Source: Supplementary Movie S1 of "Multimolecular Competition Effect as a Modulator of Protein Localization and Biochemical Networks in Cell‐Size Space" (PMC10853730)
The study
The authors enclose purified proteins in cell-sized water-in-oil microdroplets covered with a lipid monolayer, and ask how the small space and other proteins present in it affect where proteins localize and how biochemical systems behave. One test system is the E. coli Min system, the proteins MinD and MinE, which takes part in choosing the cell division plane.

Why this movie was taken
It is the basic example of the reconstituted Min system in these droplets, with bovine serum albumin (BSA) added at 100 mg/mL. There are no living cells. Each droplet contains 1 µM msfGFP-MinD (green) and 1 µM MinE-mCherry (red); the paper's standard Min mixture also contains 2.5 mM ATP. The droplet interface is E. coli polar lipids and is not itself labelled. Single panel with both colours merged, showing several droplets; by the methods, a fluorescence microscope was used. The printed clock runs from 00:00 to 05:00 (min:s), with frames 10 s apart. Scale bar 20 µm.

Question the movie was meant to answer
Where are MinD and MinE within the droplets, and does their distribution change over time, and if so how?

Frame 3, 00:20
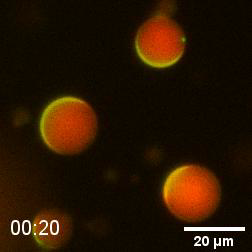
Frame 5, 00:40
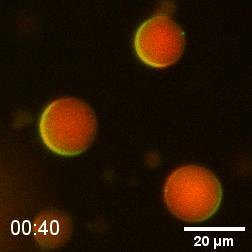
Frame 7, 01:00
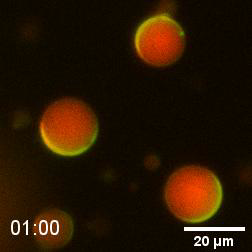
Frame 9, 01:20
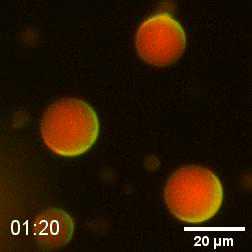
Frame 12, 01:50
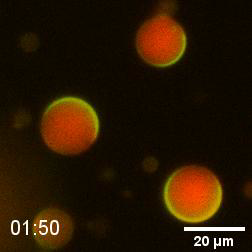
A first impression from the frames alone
The gap in the Min wave's circuit seems to close from cycle to cycle. Seen: each cycle, the MinD crescent fades on the upper-left rim and a new MinD arc appears on the right. The fading site moves forward in the direction of travel: roughly 9 to 11 o'clock at 00:30, 8:30 to 12 at 02:40, and 9 to 1 at 05:00. The new arc starts further back toward that site: about 2:30 to 5 o'clock at 00:40, about 1 to 4 at 03:10. The unvisited stretch of rim therefore shrinks from both ends. Established: from other work cited in the notes, pole-to-pole oscillation in similar droplets can settle into travelling waves. Inference: either the plane of a single wave is turning toward the focal plane, or a side-switching mode is relaxing into rotation. A spherical droplet offers nothing to pin the wave axis, so slow precession is plausible and would be the newer observation. Only two full cycles are seen, so this is tentative.

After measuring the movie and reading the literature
A side-switching protein wave turns into a rotating one
In one of three sharp droplets, the bacterial Min proteins first jump once between opposite sides and within two cycles come to run nearly all the way round the edge, which most likely is the already known settling of a back-and-forth wave into a travelling one.

What cannot be tested comes first: this is one droplet of three, in one optical plane, with one side-switch and about two cycles. The change of path is seen; its cause is inferred.

In these droplets MinD gathers on part of the lipid surface and MinE removes it from behind, so the patch moves. In two of the three sharp droplets it runs round the rim throughout, one counterclockwise and one clockwise. The lower-right droplet changes with time.

The observation is real. First, MinD sits at 10 o'clock, fades, and reappears at 4 o'clock one frame later; the rim between 12 and 1 stays near background (35-44 against about 32). At the next crossing this stretch reaches 79 to 48, and at the third, incomplete, 90 to 74. The reader's clock positions agree with measurement. One correction: most of the closing is the fading end moving forward; the new arc's rear edge at full extension shifts only from 1.5 to 1.3 o'clock. Constant radii and unchanged neighbours argue against a focus shift, although an early fall in this droplet's centre brightness is unexplained.

I favour a change of mode, from a standing side-to-side oscillation to a travelling wave. Fitted to frames 1-10, the best mixture is nearly pure standing (0.09 on a scale where 1 is travelling); it rises to 0.70, 0.92, 0.95 and 0.99 in later windows, while the steady left droplet gives 0.92 and 0.91. At the flip, a faint remnant on the old side coexists with the new arc. Against this, the standing fit to frames 1-10 is only slightly better than a travelling one (7.48 against 8.66), and both miss some frames.

The rival is a travelling wave whose axis turns. Its fitted angle to the line of sight falls from 88 to 47 degrees, and the mixed model also tilts, from 74 to 46. But the steady control's fitted angle differs by 27 degrees between windows, so the angle is poorly known. A drifting axis hardly improves the whole-movie fit.

The favoured reading is ordinary. The same group showed pulsing, then pole-to-pole oscillation, then travelling waves in these droplets and in simulation, and reported that at 1 µM MinE all waves start standing and about 70% become travelling. Round E. coli cells also change oscillation direction. The source paper scores only whether MinD moves 45 degrees or more; the passages, figures and supplementary pages opened do not discuss mode or axis. Three-dimensional imaging over many cycles would decide whether any precession exists.

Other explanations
1. TRAVELLING WAVE THROUGHOUT, WITH ITS AXIS TURNING (precession): about 30%.
FOR: travelling fits give an axis-to-line-of-sight angle of 88, 73, 56, 50, 47 degrees in successive overlapping windows, and 82 to 43 in an independent fit. A central glow in frames 4-6 could be a patch crossing a face. Changes of direction are known in round E. coli.
AGAINST: it fits frames 1-10 slightly worse than a standing wave; a linearly drifting axis barely improves the whole-movie fit (9.77 to 9.20; frames 4-6 and 12-13 stay at 9-18; limited starts, so weak). The angle is poorly fixed by one plane: the steady left control gives 4 and 31 degrees in its two windows, a spurious change of 27 degrees, against about 41 here.

2. DROPLET PHYSICALLY ROLLING with a fixed wave axis: about 5-8%.
FOR: rim specks shift (lower-right about 7.9 to 7.5 h in 20 s; top droplet about 3.5 to 2.3 h, opposite to its wave).
AGAINST: specks may diffuse; the top droplet's wave path does not change comparably.

3. FOCUS SHIFT, DRIFT OR AN OUT-OF-FOCUS OBJECT: about 3-5%.
AGAINST: radius 28.3-29.2 px without trend; neighbours constant to 0.08-0.15 px with unchanged waves.
FOR: centre brightness falls (green 88 to 66, red 244 to 223) while the left droplet's green stays flat; unexplained.

4. NOISE OR DISPLAY ARTEFACT: under 1% (changes of 40-50 grey levels).

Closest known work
PMC6667215 (eLife 2019; opened, passages read), the nearest: same group, same droplet system. Fig 9/Video 9: pulsing becomes pole-to-pole oscillation, then 'settles into traveling waves'; a noise-free simulation reproduces it. Same: standing to travelling in small single-wave droplets. Differs: filmed from wave emergence; the passages read do not measure the wave's axis or a mixed intermediate.

PMC9177070 (Sci Adv 2022; opened, passages read): same droplets with msfGFP-MinC. At 1 µM MinE all start as standing waves and about 70% become travelling after about four oscillations (ATP-regenerating system). Same: the mode change at the same MinE concentration. Differs: tags; no axis tracking in the passages read.

PMC1484588 (PLoS Comput Biol 2006; opened, passages read): round E. coli cells change oscillation direction and MinD can glide in rotation; reproduced by a stochastic model. Differs: cells and simulation.

PMC13116265 (Small Sci 2026; opened, passages read): size scaling of droplet waves; no axis drift found in those passages.

PMC5217063 (eLife 2016; not opened, abstract only): pole-to-pole, spiral and travelling patterns chosen by chamber geometry.

Left as new under the favoured reading: only one more example, with tagged MinD and MinE, and a measured mixture rising over about two cycles. Axis turning would be new but is not shown.

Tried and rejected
- Brightness-threshold centroids: contaminated by the scale bar; replaced by edge-fitted circles.
- Planar ellipse fits by window: axis ratio 0.05, 0.33, 0.47, 0.41, 0.65; rising overall but not strictly; superseded by a check.
- Whole-movie sphere fits, fixed or drifting axis: no clear winner.
- Cap-leap test: 95 or 27 degrees depending on assumed imaging plane, so not decisive.
- MinE lag: MinE trails MinD in both neighbours (left 23-58 degrees, top 15-52). In the lower-right droplet it is within 5 degrees in frames 1-4 but also near 0 in frames 16-18, when the wave is travelling; not decisive.
- Interior brightness as proof of a patch over the pole: ambiguous, since released MinD also brightens the thick centre.
- Fourth droplet: clock overlay and blur prevent measurement.

